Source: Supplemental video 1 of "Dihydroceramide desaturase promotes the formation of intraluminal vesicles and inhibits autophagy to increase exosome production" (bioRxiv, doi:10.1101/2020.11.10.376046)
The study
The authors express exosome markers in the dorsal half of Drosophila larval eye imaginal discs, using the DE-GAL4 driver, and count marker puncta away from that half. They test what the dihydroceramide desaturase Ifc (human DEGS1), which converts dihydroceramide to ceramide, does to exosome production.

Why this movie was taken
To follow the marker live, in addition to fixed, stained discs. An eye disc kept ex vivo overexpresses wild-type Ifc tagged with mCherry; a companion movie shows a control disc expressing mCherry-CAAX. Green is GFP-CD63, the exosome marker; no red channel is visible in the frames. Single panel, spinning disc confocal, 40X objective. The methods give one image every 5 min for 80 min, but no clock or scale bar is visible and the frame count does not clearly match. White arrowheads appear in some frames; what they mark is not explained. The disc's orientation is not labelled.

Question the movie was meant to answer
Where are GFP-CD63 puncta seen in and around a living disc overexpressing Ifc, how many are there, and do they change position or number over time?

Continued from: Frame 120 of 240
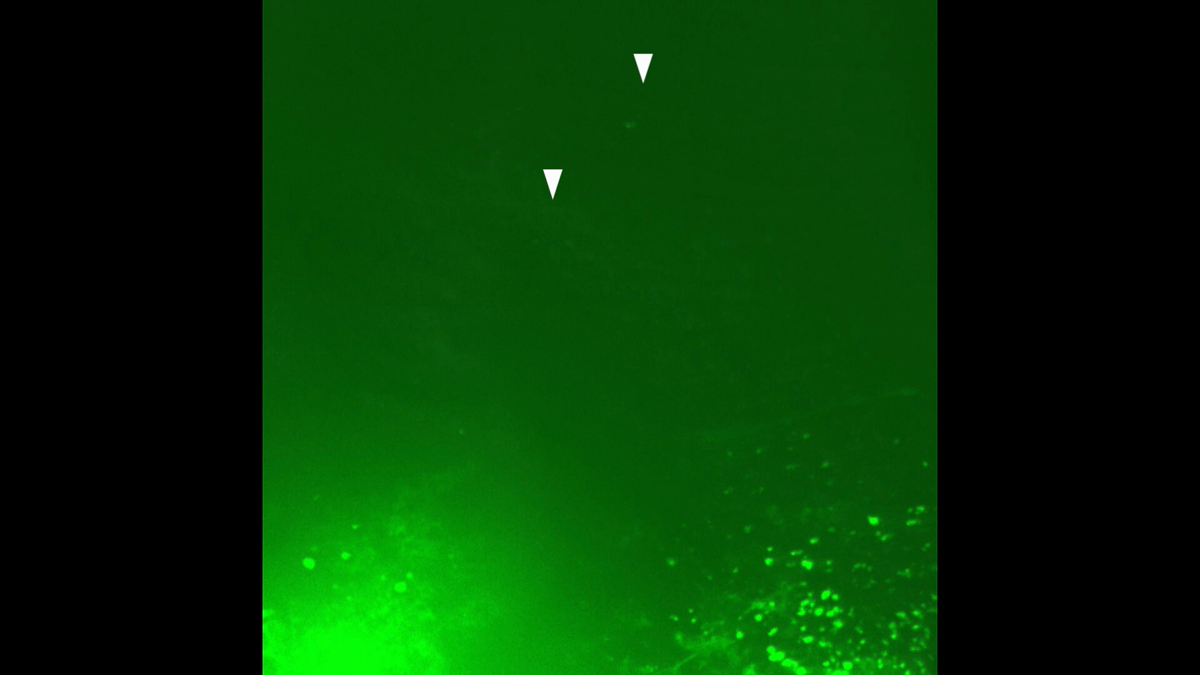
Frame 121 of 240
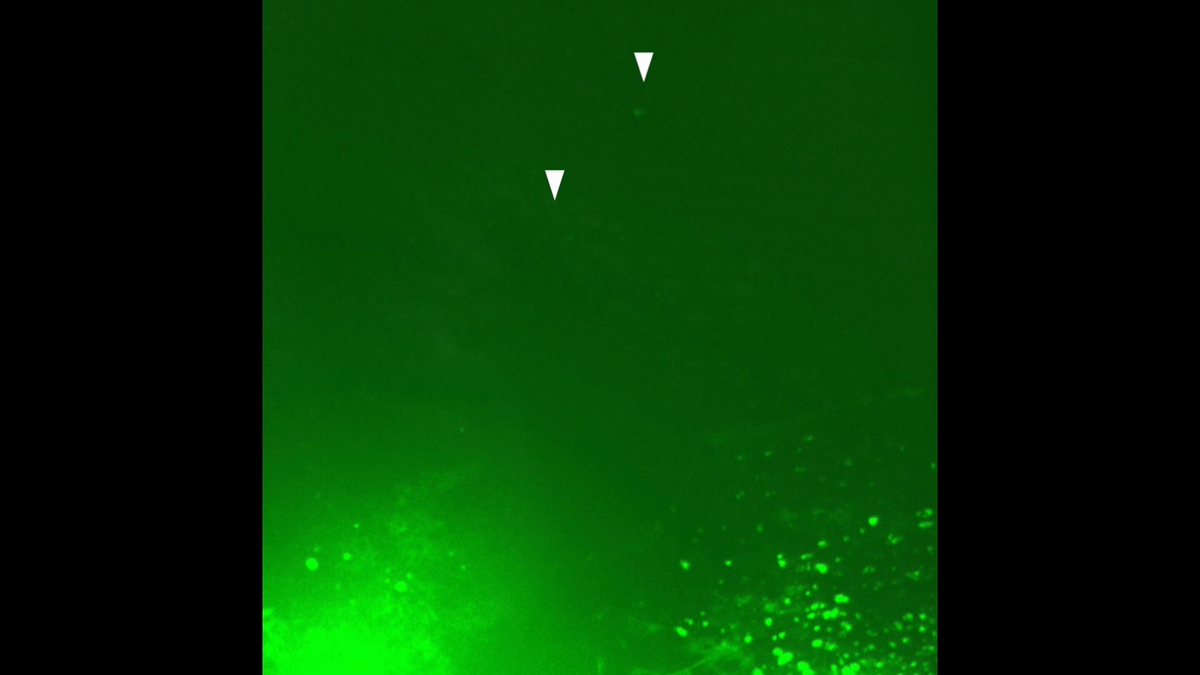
The candidate for released GFP-CD63 takes a fifth outward step while the puncta group moves mainly sideways, so shared drift alone cannot explain it. The dim speck farther out keeps pace, and a barely visible grain lies outward of the diffuse band's centre, below the second arrowhead. That grain hardly rises above background and moved little, if it is one of those seen before. The company of the outer speck favours a deforming tissue surface over a lone crawling cell. The candidate remains one faint spot.

The group again slides past the nearly stationary brightest tissue. Within it, the large, probably endosomal compartment at its outer side that earlier jumped ahead now stays almost in place as its neighbours pass. Intracellular transport could do this, as could location in another cell or layer.

Several puncta on the group's inner margin, facing the brightest tissue, brighten. The most striking was already a faint blur in earlier images and travelled with the group as it sharpened, so tissue tilting into focus explains it better than a new endosome or marker accumulation. No release is visible.

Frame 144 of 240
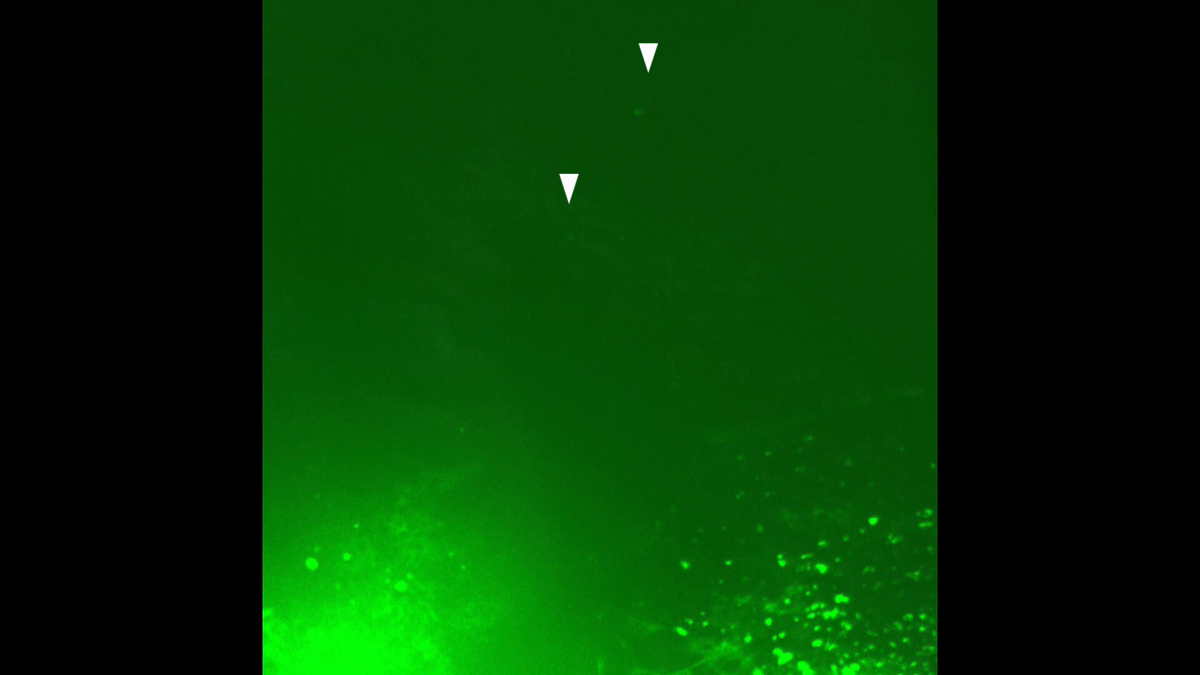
The GFP-CD63 compartments did not visibly change: the large, probably endosomal puncta, the fine strands and the candidate for released material all keep their places. One recorded image is again being held, so endosome transport and secretion cannot be judged, and only the arrowheads move.

The second arrowhead comes to rest above the barely visible grain, so the authors may be following it as a second piece of marker. It is much dimmer than the candidate, so it could be a small vesicle cluster, a larger one out of focus, marker in a thin cell process, or noise. Repeats of one image cannot decide. If a grain reappears in the next recorded image and shifts with the candidate, shared tissue movement would gain support; independent movement would suggest separate carriers.

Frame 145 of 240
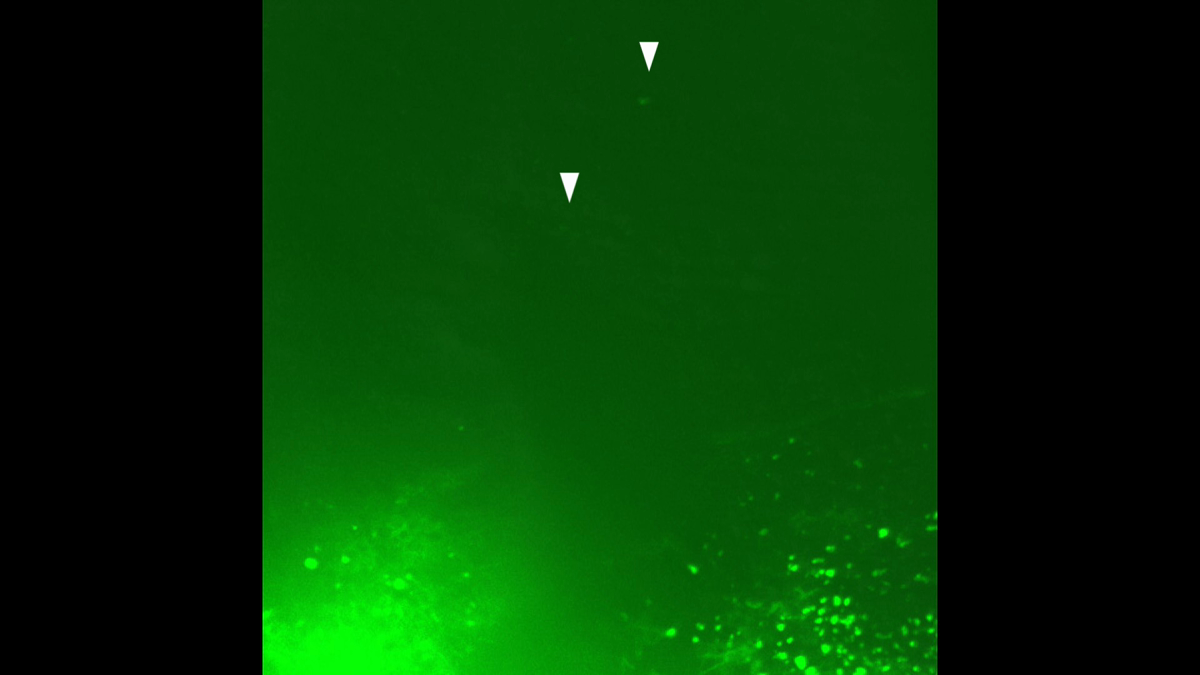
The disc keeps deforming, and the candidate for released GFP-CD63 takes a sixth outward step just as the puncta group shifts sideways and slightly inward. This divergence argues more strongly against uniform drift. The dim speck farther out again moves outward about as far, and a weak grain remains below the second arrowhead, also a little farther out. Distant marker therefore seems to move as a set, which fits a stretching or sliding tissue layer, or flow, better than one crawling cell. The candidate stays single and faint, and its step is shorter than the early ones.

The brightest tissue barely moves. A faint linear edge beyond the group slides along its own length in the group's direction, so it probably belongs to the moving tissue and not to the stationary part. Most compartments keep their neighbours, but a small outer punctum and a large inner one seem to shift against the group. Endosome transport could explain this, as could one punctum leaving focus while another enters. A lobed compartment now appears as two adjacent puncta, through separation or sharper focus, and a small bright punctum nearby is lost. None of this shows release.

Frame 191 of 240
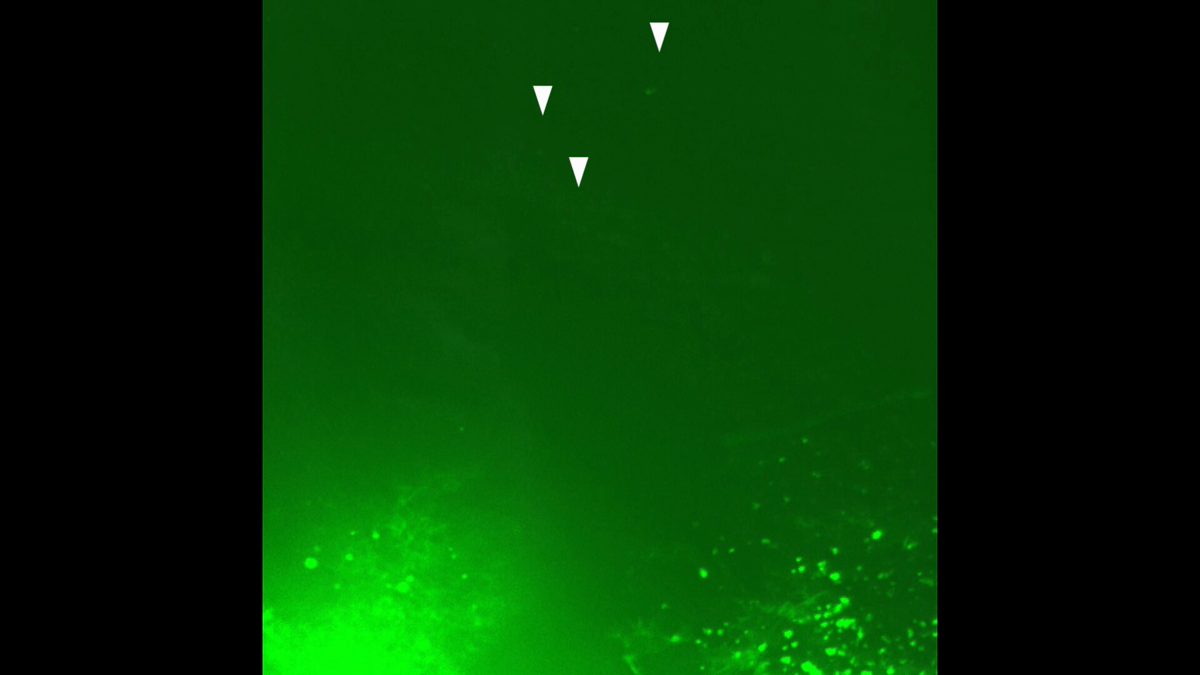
The candidate for released GFP-CD63 takes a seventh outward step, at the single image change in this interval, while the puncta group again shifts sideways and slightly inward. Large compartments in the brightest tissue hardly move, so sliding or deforming layers remain likely. The candidate stays single and faint, and the dim speck farther out makes almost the same step, which fits a moving tissue layer better than a lone crawling cell or free diffusion.

A third arrowhead appears during the earlier hold, without new signal arriving. A faint grain lies beneath it in the new image, slightly farther out than a weaker one in the image before. It could be a small vesicle cluster, marker in a thin process or noise.

The large outer compartment that has moved out of step before now shifts back against its group, through endosome transport or movement of its host cell. Several inner compartments look merged into a clump, and a bent strand on the group's inner margin becomes distinct. Endosome clustering and cell-process remodelling could explain these, as could refocusing. No release is visible.

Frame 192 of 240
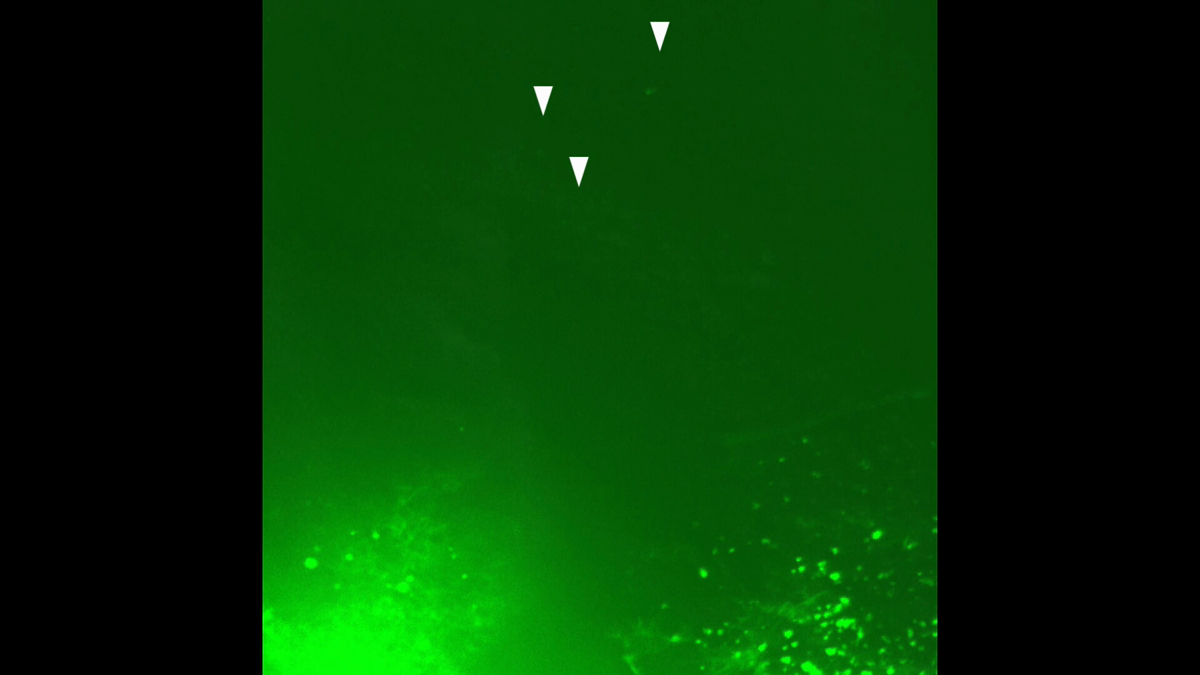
The GFP-CD63 compartments did not visibly change. The large, probably endosomal puncta, the clump and bent strand in the puncta group, and the faint candidate for released material all keep their places and shapes. One recorded image is still being held, so this stillness says nothing about endosome transport or secretion, and the slight arrowhead drift is not vesicle motion.

The candidate is not perfectly round: a compact spot carries a short, fainter extension. That would fit a small vesicle cluster, marker along a thin cell process, or blur from movement during the exposure. Grains beneath the two inner arrowheads persist, but repeats of one image confirm neither. Across the recorded images so far, one clear distant punctum and one much dimmer speck farther out can be followed throughout, moving outward together. Their movement is better supported than any rise in exosome number.

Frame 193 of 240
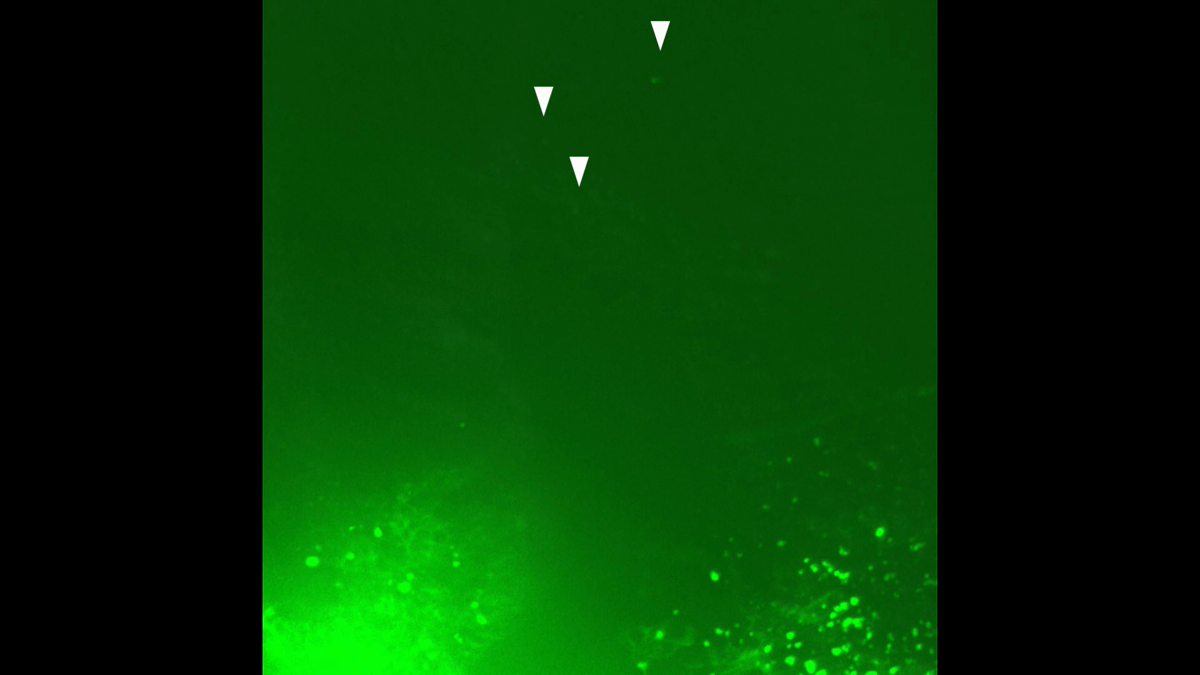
The candidate for released GFP-CD63 takes an eighth outward step at this image change, while the puncta group mainly slides sideways and the brightest tissue barely moves. The dim speck farther out and the faint grain beneath another arrowhead step outward by nearly the same amount. Three pieces of marker moving in parallel favour a shared moving layer, or flow, over separate crawling cells, and argue against free diffusion. The candidate stays single and faint.

The clump of large, probably endosomal compartments now resolves into a short chain of separate puncta, so the earlier merged look was probably crowding or blur rather than fusion. The large outer compartment again lags behind its neighbours, supporting its own transport or a position in another cell or layer. The bent strand fades and compact puncta stand nearby, through cell-process remodelling or refocusing. Puncta also sharpen at the brightest tissue's margin, but no release is visible.

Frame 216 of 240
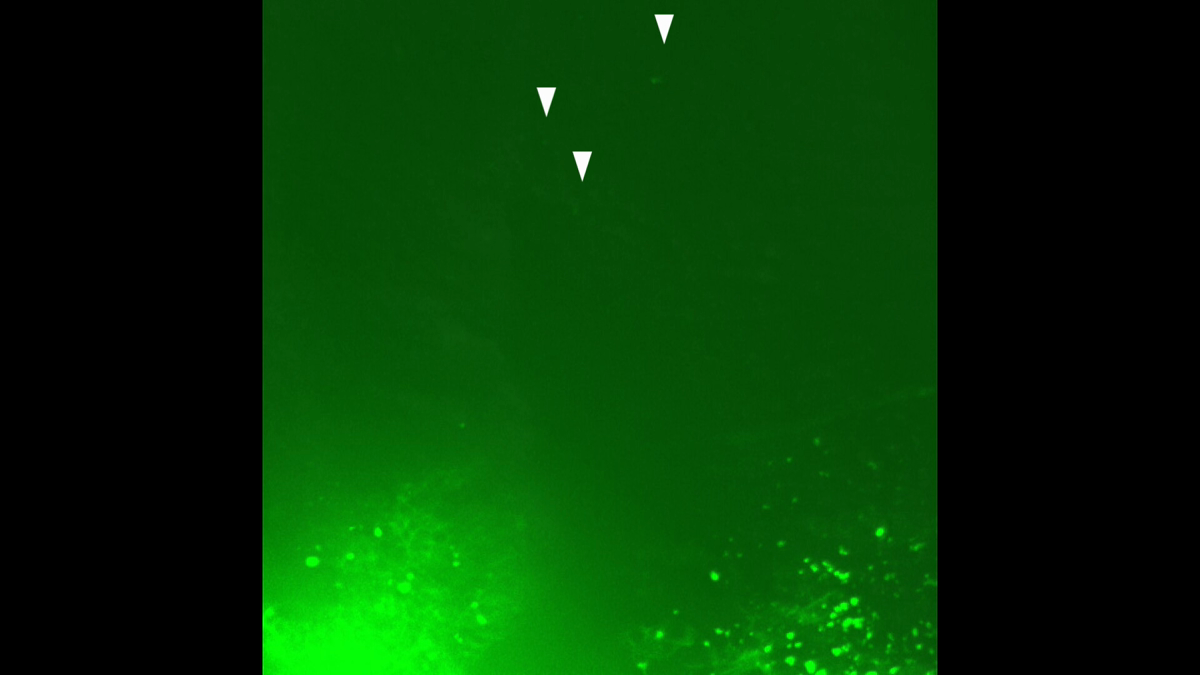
The GFP-CD63 compartments did not visibly change. The large, probably endosomal puncta, the chain in the puncta group and the faint candidate for released material keep their places and shapes, as expected while one recorded image is held. Endosome transport and secretion therefore cannot be judged. The three arrowheads drift by different amounts over unmoving signal, so their paths are not vesicle motion.

The grains beneath the two inner arrowheads stay barely above background. Their persistence in a held image does not confirm them, though their recurrence from one recorded image to the next does suggest real marker. The signal is too weak here to tell a small vesicle cluster from marker in a thin process. A small, sharper punctum just beyond the brightest tissue is clearer. It was faintly present near the same place from the start and has grown more distinct while hardly moving, probably by coming into focus. It could be released material close to its source, but also an endosome in a marker-expressing cell at the margin, since the dorsal boundary is unmarked.

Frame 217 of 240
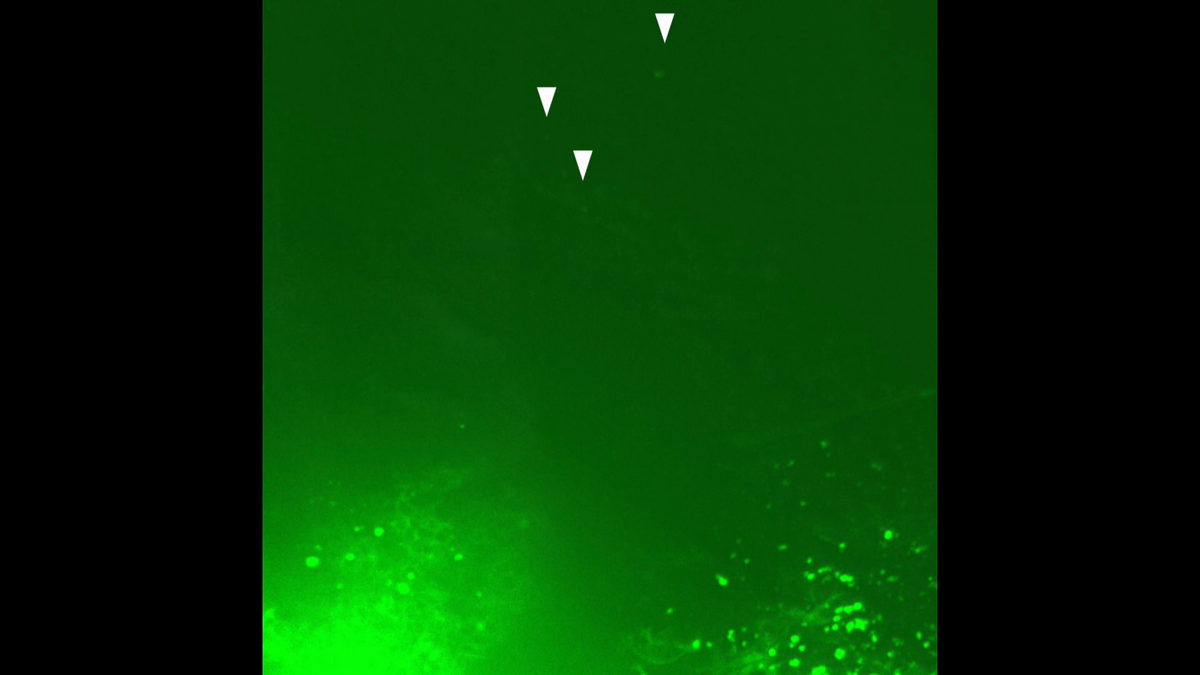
The candidate for released GFP-CD63 takes a ninth outward step, the shortest so far, while the puncta group slides sideways and slightly inward and the brightest tissue barely moves. The dim speck farther out and the grain under the middle arrowhead also make short outward steps, so the whole distant set is slowing together. That favours a settling tissue layer or flow over a crawling cell. The grain beneath the innermost arrowhead moves mainly sideways, but it lies nearer the expressing tissue, where outward movement has been smaller, so a shared stretching layer is not excluded. The sharper punctum just beyond the brightest tissue reappears almost unmoved, so it is a real structure probably held in or on that tissue.

Within the group, most compartments keep their neighbours, but two mid-sized ones lag behind or shift against them, through endosome transport or position in another layer. A large compartment at the group's inner side gains a short extension, perhaps a tubule or an adjoining small endosome, and its upper chain regroups into short bars. Focus change could contribute, and no release is visible.

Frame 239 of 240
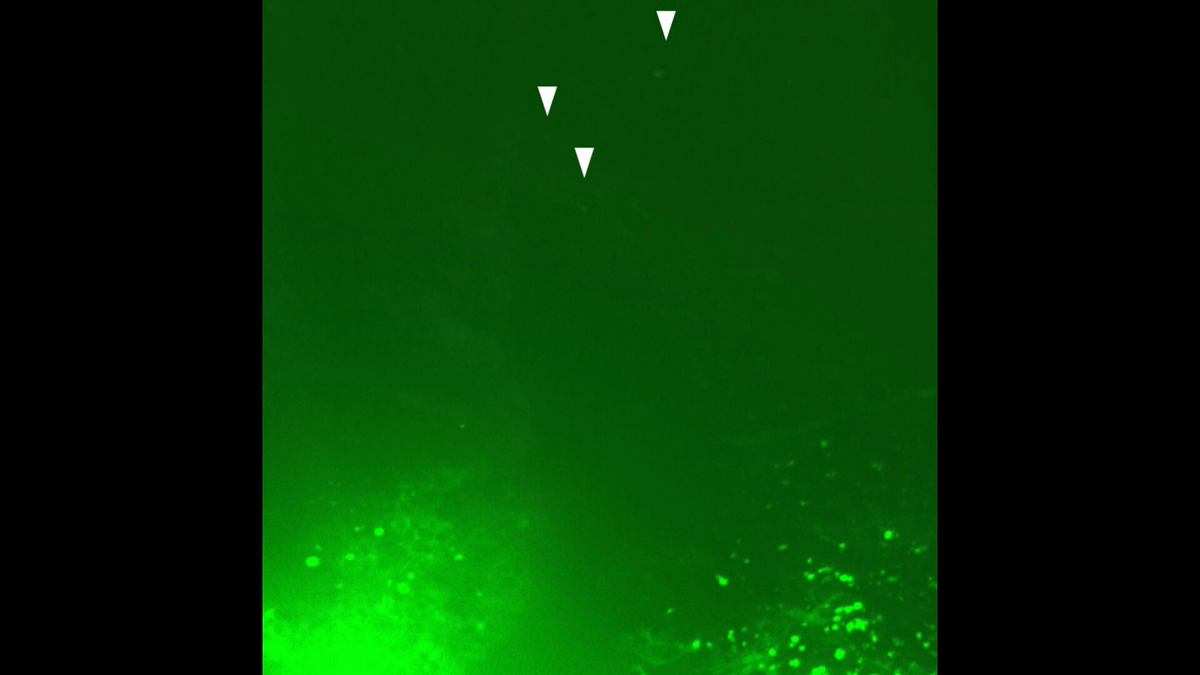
The GFP-CD63 compartments did not visibly change: the large, probably endosomal puncta, the sharper punctum just beyond the brightest tissue and the candidate for released material keep their places. The last recorded image is being held, so this stillness says nothing about transport or secretion, and only the arrowheads drift.

Across ten recorded images, one clear distant punctum advanced outward at all nine image changes without splitting or spreading. A much dimmer speck farther out did the same at every change, with similar steps that shortened together, and a grain nearer the tissue advanced less. Outward movement that is shared, ordered and greater far from the expressing tissue best fits a stretching or sliding tissue layer carrying attached marker. Slow flow is possible, and a single crawling cell is now less likely. The identity of these spots as exosomes is unproven. They were all faintly present from the first image, so they show no clear rise in number, and no release was captured. Whether Ifc raises exosome output needs the fixed-disc counts; the control movie shows only one other disc.

